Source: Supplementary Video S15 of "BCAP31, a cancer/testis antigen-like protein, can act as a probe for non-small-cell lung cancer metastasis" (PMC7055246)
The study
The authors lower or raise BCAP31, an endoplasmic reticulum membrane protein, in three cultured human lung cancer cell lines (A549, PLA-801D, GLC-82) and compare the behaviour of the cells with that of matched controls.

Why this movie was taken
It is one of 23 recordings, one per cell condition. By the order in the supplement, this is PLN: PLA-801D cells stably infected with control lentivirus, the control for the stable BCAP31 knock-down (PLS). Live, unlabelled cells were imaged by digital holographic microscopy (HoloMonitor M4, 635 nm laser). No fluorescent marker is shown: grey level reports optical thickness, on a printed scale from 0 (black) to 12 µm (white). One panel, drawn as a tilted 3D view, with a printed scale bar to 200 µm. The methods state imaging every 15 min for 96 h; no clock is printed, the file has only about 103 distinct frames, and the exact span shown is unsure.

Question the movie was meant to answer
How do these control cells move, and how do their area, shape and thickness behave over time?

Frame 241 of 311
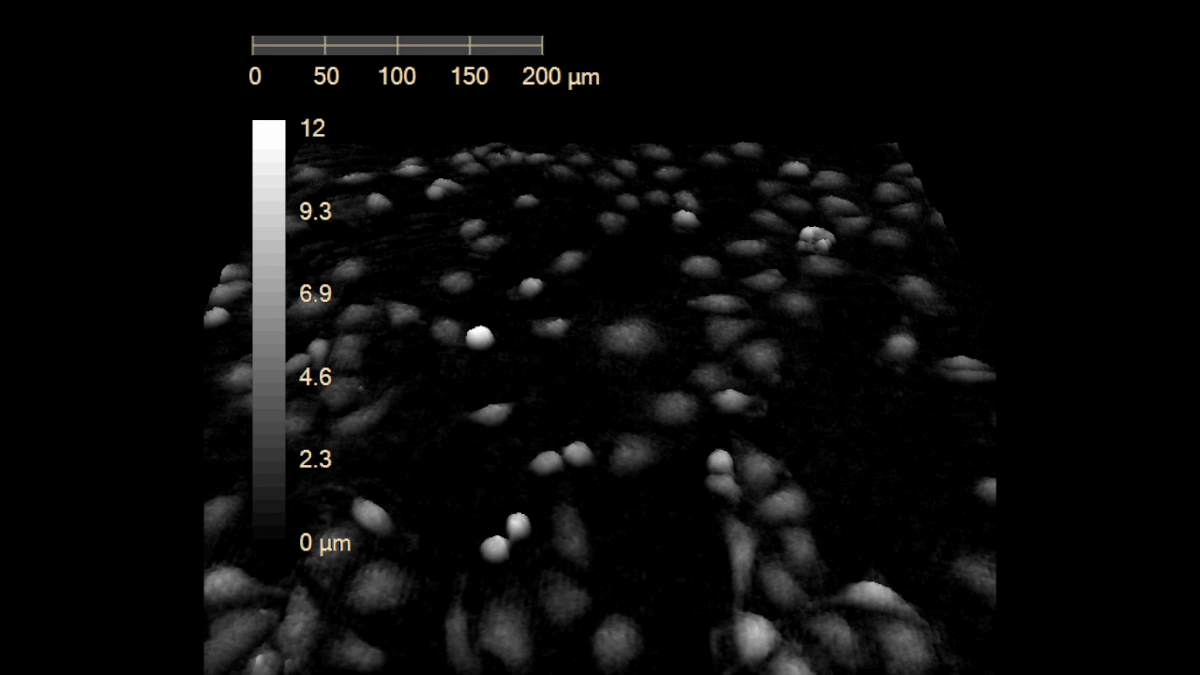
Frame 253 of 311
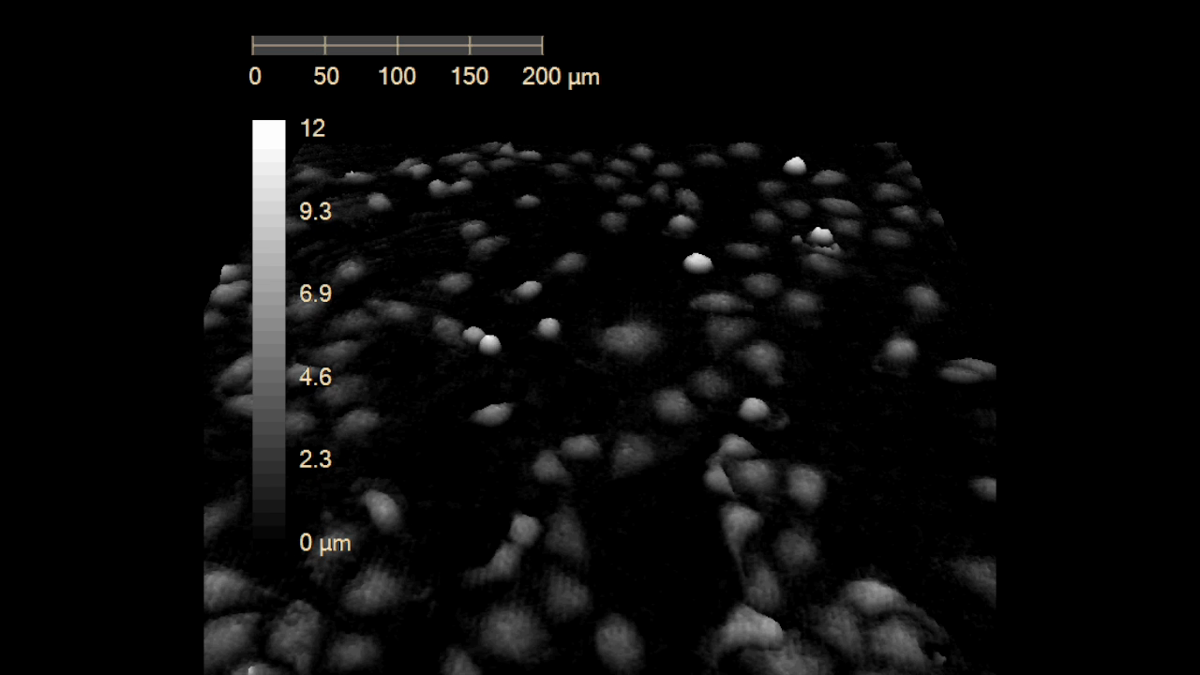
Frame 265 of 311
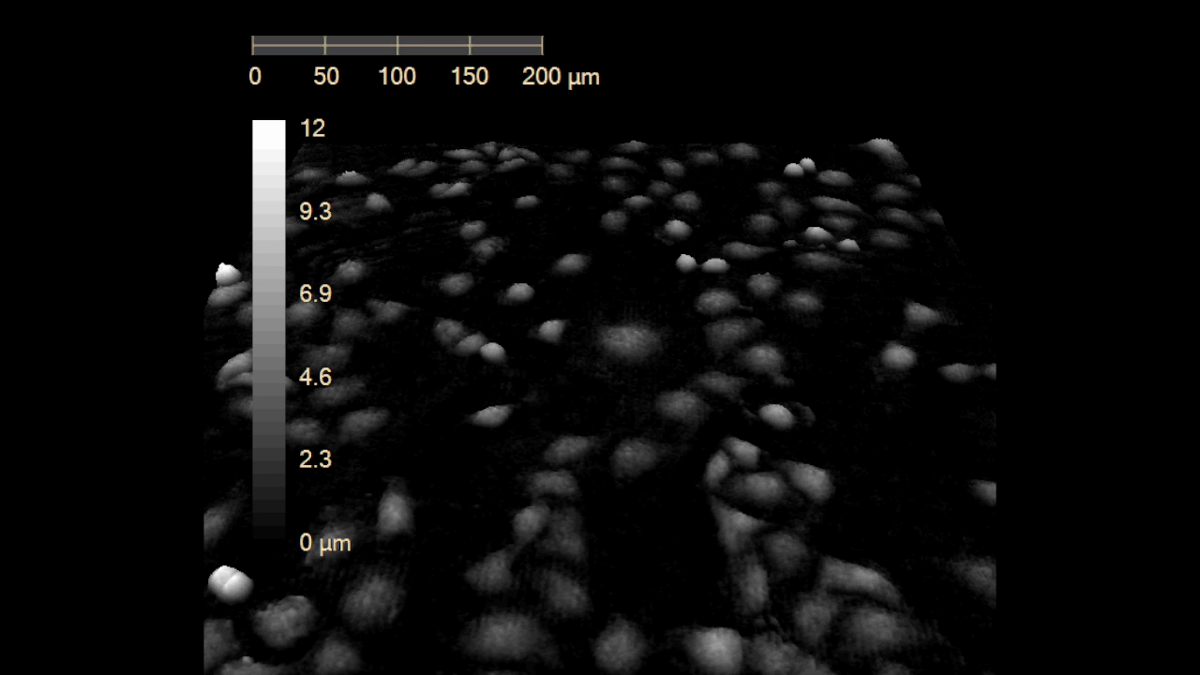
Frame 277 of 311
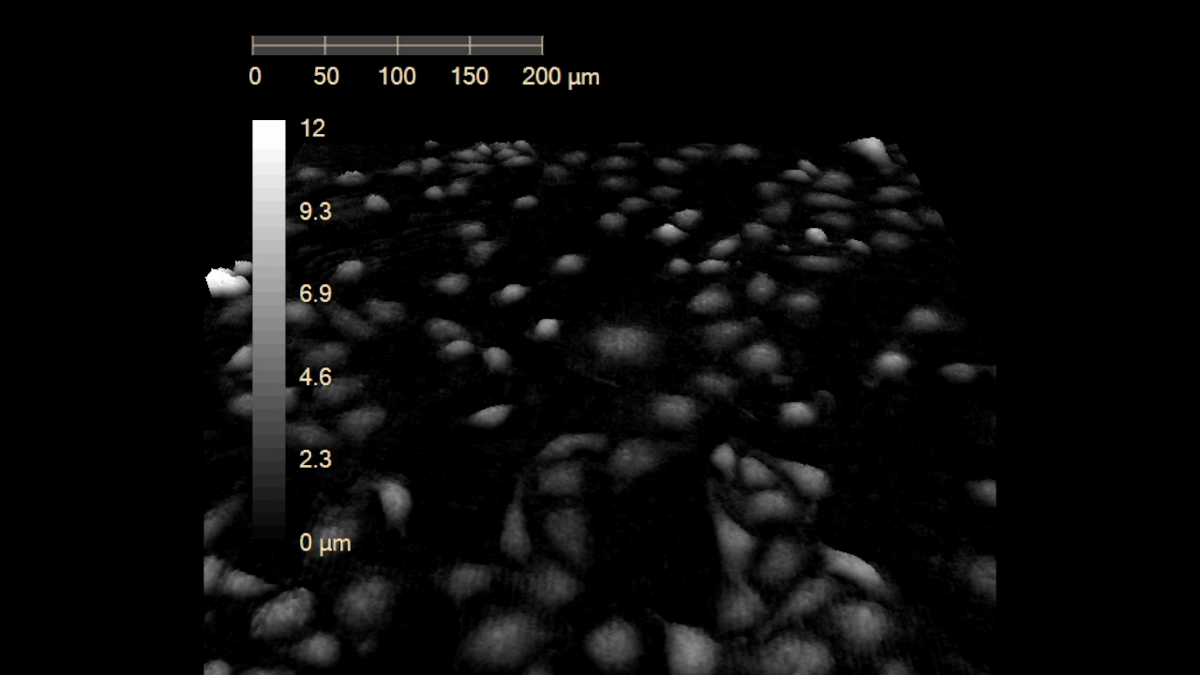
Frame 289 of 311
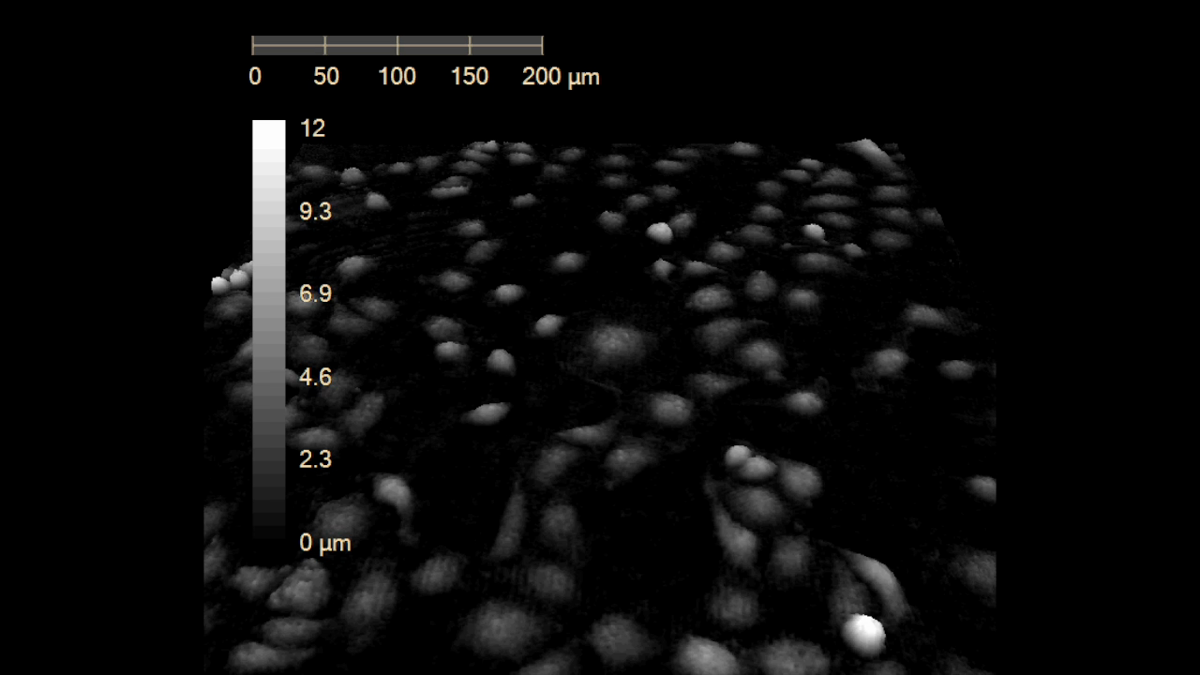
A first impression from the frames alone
Lobed mitotic cell gives two unequal bodies and a fragment that persist. Seen: the cell rounds to near the top of the scale, then becomes several-lobed instead of splitting cleanly. It shows a bright core with a low ragged rim, then resolves into two unequal bodies and a small fragment. The thicker body stays tall for several images before settling, and a thin strand joins the other body to the fragment. Every other clearly resolved division gives two similar daughters within one or two images. Inference: a multipolar or strongly asymmetric division, or mitotic cortical blebbing, with viable products. Established: multipolar divisions are common in aneuploid cancer lines. It occurs in a control infected culture, so it belongs to the baseline.

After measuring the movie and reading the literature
One cancer cell divides abnormally into uneven pieces
In a control culture, 1 of about 21 clearly seen lung cancer cell divisions went through a lobed stage and left a larger body, a smaller body and a small fragment, all still present when the movie ends; the cause was not tested.

What could not be tested comes first. The movie has no DNA, spindle or death marker, so the type of division is inferred. The optical-volume test against death found no loss, but no dying cell was available to validate it.

In this control culture, 1 of about 21 clearly resolved divisions went differently. A spread cell of about 6 µm rounded to the top of the thickness scale, as mitotic cells here do. One image later it was four-lobed, and one image after that it was three bodies of falling size. It settled into a large body, a smaller one and a small fragment, all present at the last of the movie's 52 distinct images.

At frames 276-288 the bodies held 62-64%, 30-33% and 5-6% of the summed thickness, and the total (2238-2385) equalled that of the mother before rounding (2080-2540). Between the two main bodies the larger had 65-68% over five measured images. Nine ordinary divisions gave 50-61%, apart from one first image at 67%. The contrast is modest: the event itself reads 60% at frame 270, and 53% at the end where a neighbour overlaps. The persistence of the split and of the fragment is the firmer difference.

Two details of the first report weaken. Long-lasting tall daughters also follow normal divisions, and the strand rises above background only at frame 306.

The best reading, at about even odds, is a multipolar and probably tripolar mitosis with incomplete cytokinesis. A 2:1 split fits two of three prospective daughters staying joined, though this joining was not seen. A sister control, S17, has one plain three-way division. Against it, S16 has one lobed division that ended in two equal daughters and a passing fragment, so lobes can be blebbing, and a blebbing bipolar division with an off-centre furrow is a close rival. The exact outcome recurred in 0 of 4 movies opened; related abnormal divisions appeared in 2 of 4.

The source paper does not discuss division shape. Its figures from these recordings plot migration and area; Fig S2 rendered blank and is known from its legend.

The kind of event is known. Tripolar divisions with fusion of two of three daughters were filmed in chrysotile-treated lung cancer cells (PMC3071733), unequal multi-daughter divisions in confined HeLa, and spontaneous tripolar mitosis occurs at 1-2% in MCF10A. What remains new is one label-free record in PLA-801D. It is an ordinary kind of abnormal mitosis in a cancer line, and a single event gives no rate.

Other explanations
1. Bipolar division with blebbing or an off-centre furrow, one bleb pinched off: about 35%. For: S16 frame 35 is lobed yet yields two equal daughters and a small fragment; a 60-68% split is only modestly beyond controls (up to 61%, once 67%). Against: here the inequality and fragment persist, and four lobes plus three bodies are more than one furrow and one bleb predict.
2. Apoptosis or mitotic death: about 10%. Against: total kept to frame 288, no further break-up, both main bodies followed as separate bodies from 264 to the end, body 1 flattening to 5.2 µm. For: body 1 stays at or above 8 µm until 294, the fragment shrinks from 186 to 55, and the total falls from 2360 to 1983 between 288 and 300; that fall is no larger than in normal control A (2836 to 1966, 270-288). Not excluded: unvalidated test, and the movie ends.
3. Two overlapping cells, or a phase-unwrapping or tilted-view artefact: about 5%. Against: one cell at 216-240, and the pieces then move apart. The ragged rim at 258 and some of the lobing at 246 could still include such error on a steep cell.

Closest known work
PMC3071733 (opened), nearest: chrysotile-treated HK2 lung cancer cells, tubulin time-lapse; tripolar mitoses give three daughters, or two of three fuse during cytokinesis. Same outcome as inferred here; differs in being induced and having a spindle marker.
PMC3382600 (opened): confined HeLa, multi-daughter and unequal divisions, viable products, re-fusion; induced by confinement.
PMC13325660 (opened): spontaneous tripolar mitosis at about 1-2% in MCF10A with viable progeny; other line, DNA label.
PMC6721694 (abstract only): heat-induced multipolar divisions.
Left as new: only one label-free thickness record of such an event in PLA-801D.

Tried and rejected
Prolonged tallness as a mark of abnormality: rejected, control daughters can stay tall. Strand as a stable bridge: rejected, above background only at 306. Volumes at the rounded stage: rejected, control mothers also inflate when round (A 1744 to 3011, #10 1905 to 2954). A dying-cell control in S13 (792,441): failed, the cell re-spread without loss. Rates in PLN, PLS and uninfected cells: not compared, at most one abnormal event per movie. Re-merging of daughters in S17 after frame 180: suggestive but confused by a neighbour, not claimed.

